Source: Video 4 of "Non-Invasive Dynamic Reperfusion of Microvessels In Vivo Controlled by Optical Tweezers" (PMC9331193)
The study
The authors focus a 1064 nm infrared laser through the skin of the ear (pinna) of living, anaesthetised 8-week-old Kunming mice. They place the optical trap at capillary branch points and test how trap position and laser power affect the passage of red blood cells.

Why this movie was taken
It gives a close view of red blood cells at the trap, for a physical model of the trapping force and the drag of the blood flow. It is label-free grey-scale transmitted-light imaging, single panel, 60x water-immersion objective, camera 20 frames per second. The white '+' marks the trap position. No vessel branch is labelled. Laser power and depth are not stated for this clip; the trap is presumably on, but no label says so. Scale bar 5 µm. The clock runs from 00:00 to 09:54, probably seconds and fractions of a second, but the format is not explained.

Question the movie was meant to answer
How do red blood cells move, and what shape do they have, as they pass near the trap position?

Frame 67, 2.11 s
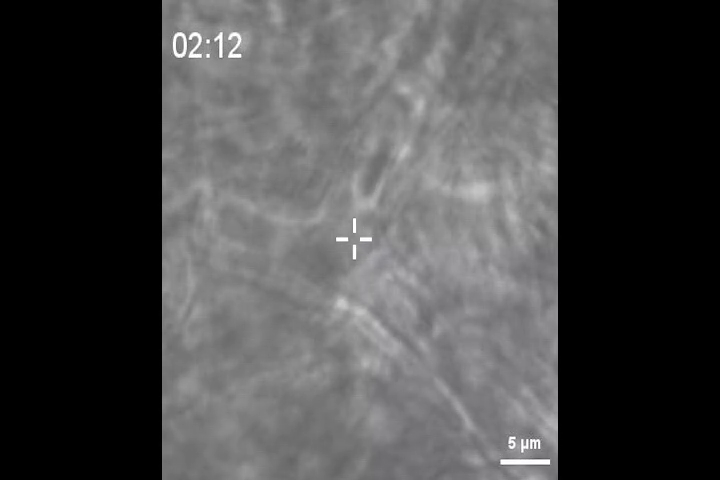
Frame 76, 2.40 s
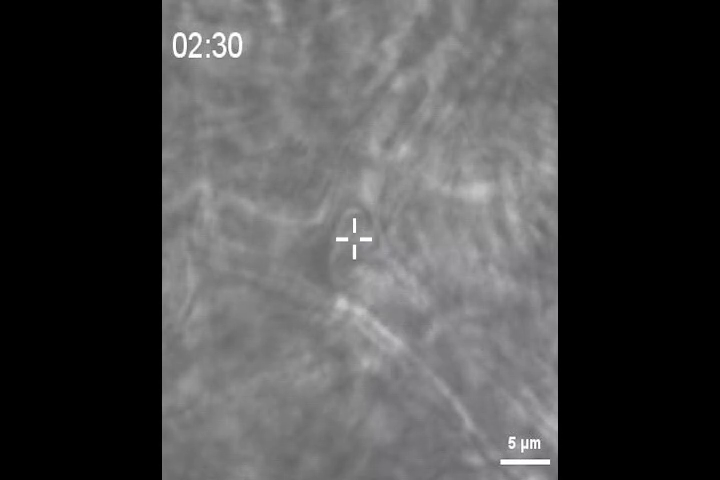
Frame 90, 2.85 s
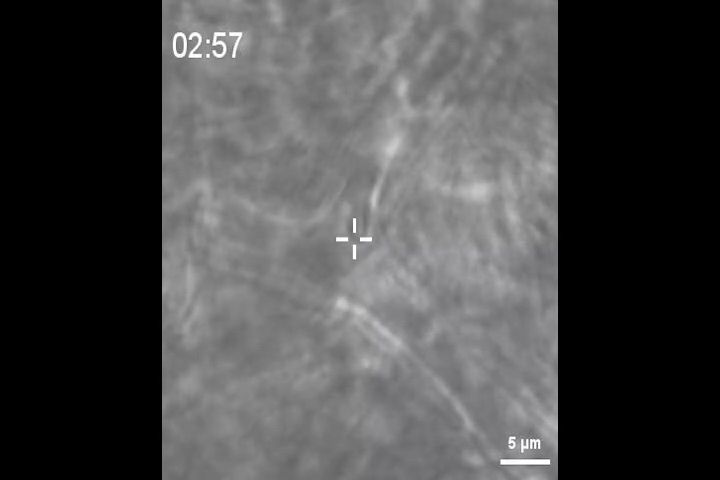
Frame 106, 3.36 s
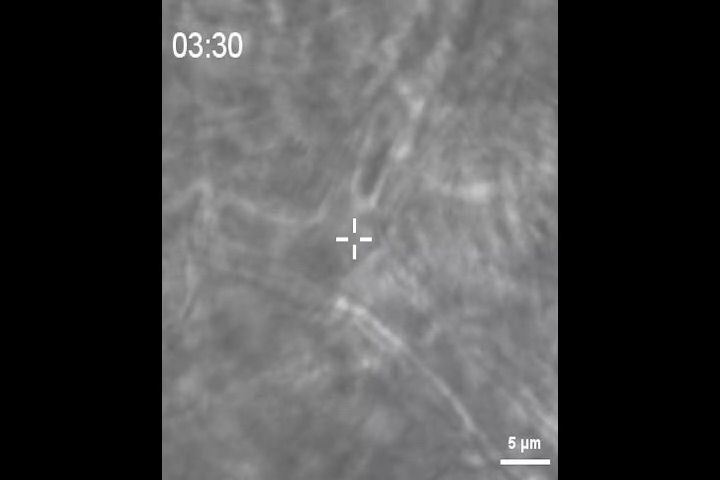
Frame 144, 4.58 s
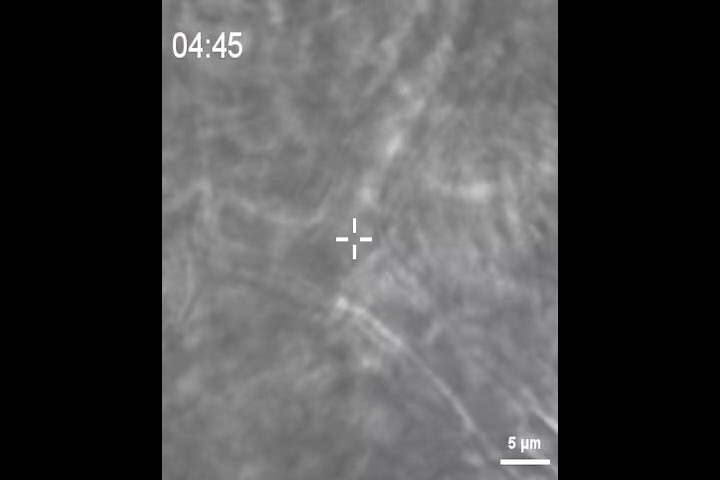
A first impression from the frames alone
Unobstructed red cells enter what looks like the slower outlet. Seen: the second (02:15) and third (05:12) cells reached the fork with no cell at the neck entrance, and both went into the neck. The first and fifth cells also ended there once it cleared. Freely moving cells in the neck travel at about 13-16 µm/s. Bodies in the side branch move at roughly 20-30 µm/s and supply cells at 40-50 µm/s, if the clock counts sixtieths. Established: at capillary forks red cells usually favour the faster branch. Inference: the side branch probably carries the larger flow, so lone cells choosing the neck run against the usual bias. That would be expected if an optical pull at the neck mouth captures cells and hands them to the neck, so the trap would set the route as well as delay the cell. Geometry at the mouth, such as a straighter path or a wider neck, could do the same. The numbers are very small.

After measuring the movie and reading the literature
Laser trap steers red cells into its branch
Two of two lone red blood cells that reached an open vessel fork in a mouse ear entered the slower branch, whose mouth held the laser trap; this matches the steering the source paper already reports, but without a laser-off clip of this fork two cells cannot show that the trap chose their route.

A mouse-ear capillary splits into an upper neck, with the trap mark at its mouth, and a side branch. The first reader saw lone cells enter the neck and proposed that the trap sets the route against the usual preference for the faster outlet. The decisive test, the same fork with the laser off, was not supplied, so the cause is untested here.

The events are there. Seven red cells reach the fork; four enter the neck and three the side branch. Two of two lone cells with a free mouth, C and D, enter the neck. Neither goes straight in: each lays a lobe into the side branch and draws it back. Two close pairs split one each way, with identities unresolved, and the last cell meets a filled mouth and goes to the side.

Cells are held at the mark. Against an empty-neck reference, four of four releases begin with the rear within 1-2 µm of it. D's front nearly stops (0.3 µm/s) for over a second, and reaches 10.4 µm/s after release.

I suspected that the neck looked slow only because the trap plugs it. The added test went against that: with nothing at the mark, C moved off at 15.3 µm/s, while usable side-branch fits gave 20-37 and supply cells 41-52. The neck is probably the lesser outlet, as the first reader inferred, though lumen and plasma flow were not measured and this is one cell.

That does not make the routes abnormal. A figure with the same layout reports about 45% of cells entering this branch with no laser, rising to about 66% near 220 mW and falling at higher power. If it is the same fork, two of two has a chance of 0.20 without any steering, and four or more of seven 0.39. At the one other fork supplied, Branch III signal is strong only with the trap on, which favours steering in general.

The source paper makes this its main result: a trap near the entrance pulls cells into Branch III, where they are held, stretched and released; it cites this video for the stretching. What is left beyond it is the scoring of two lone cells and a hint that a held cell sends the next arrival the other way. Three cells fit that hint, four cannot test it, and jams and alternation at forks are described elsewhere. The finding is real, small and already explained by its own paper.

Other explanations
1. Ordinary chance at a near-even fork, trap only delaying (about 20%). For: 45% baseline, 0.20 and 0.39 chances. Against: trap-on signal at the other fork. Untested here.
2. Mouth geometry or natural lingering at the apex (about 10%). For: both lone cells straddled; lingering at forks without a trap is published. Against: 4 of 4 releases start at the mark, and free cells farther down the neck do not stall. May contribute.
3. The neck is slow only because cells are plugged at its mouth. I favoured this as a caveat at first; the added test went against it: cell C with nothing at the mark moved at 15.3 µm/s. What remains: D's hold did nearly stop neck flow, and one cell is one event.
4. Occupancy of the mouth decides the route. For: G and one of each pair went to the side with the mouth filled. Against: the other cell of each pair waited and entered the neck. Goes along with trap holding.
5. Editing or drift artefact (under 3%). Against: smooth tracks and stable background.

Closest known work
Nearest: PMC9331193 (source, opened). Same effect, mechanism and video, with a laser-off baseline at a fork of the same layout. Left as new: only the scoring of 2 lone cells against mouth state and the outlet speeds.
PMC7140472 (review, opened at passages): tweezers hold and block red cells in mouse-ear capillaries, and in vivo trapping can redirect red cells into unperfused capillaries. No single-cell route score.
PMC10646234 (opened at passages): router built from trapped red cells sends targets into chosen branches through driven flow; other mechanism, larger vessels.
PMC6750893 (opened at passages): red cells in capillaries assumed to follow the largest pressure force, with jam exceptions; no trap.
PMC13351919 (opened at passages): red-cell lingering at forks in vivo alters partition; no trap.
PMC7220926 (opened at passages): a leading neutrophil raises resistance and the follower takes the other branch; other cell and drive.
PMC4802177 (not opened, search listing only): optical micromanipulation in zebrafish.

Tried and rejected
Fisher test of route against mouth occupancy: p = 0.43 with 2 free and 5 occupied, p = 0.029 only if all four neck entries are called free; the second coding is post hoc and is not used. The idea that neck slowness is wholly made by the trap: went against by a check. Flow balance from width times speed: rejected, side fits unstable and widths are of moving signal. Small particles as a measure of natural split: rejected, both arrived with the neck mouth blocked. Registering Fig 5A to the movie: not possible, figures are not in the sandbox; match is by layout only. My first holding times came from a background that contained held cells; repeated with an empty-neck reference.

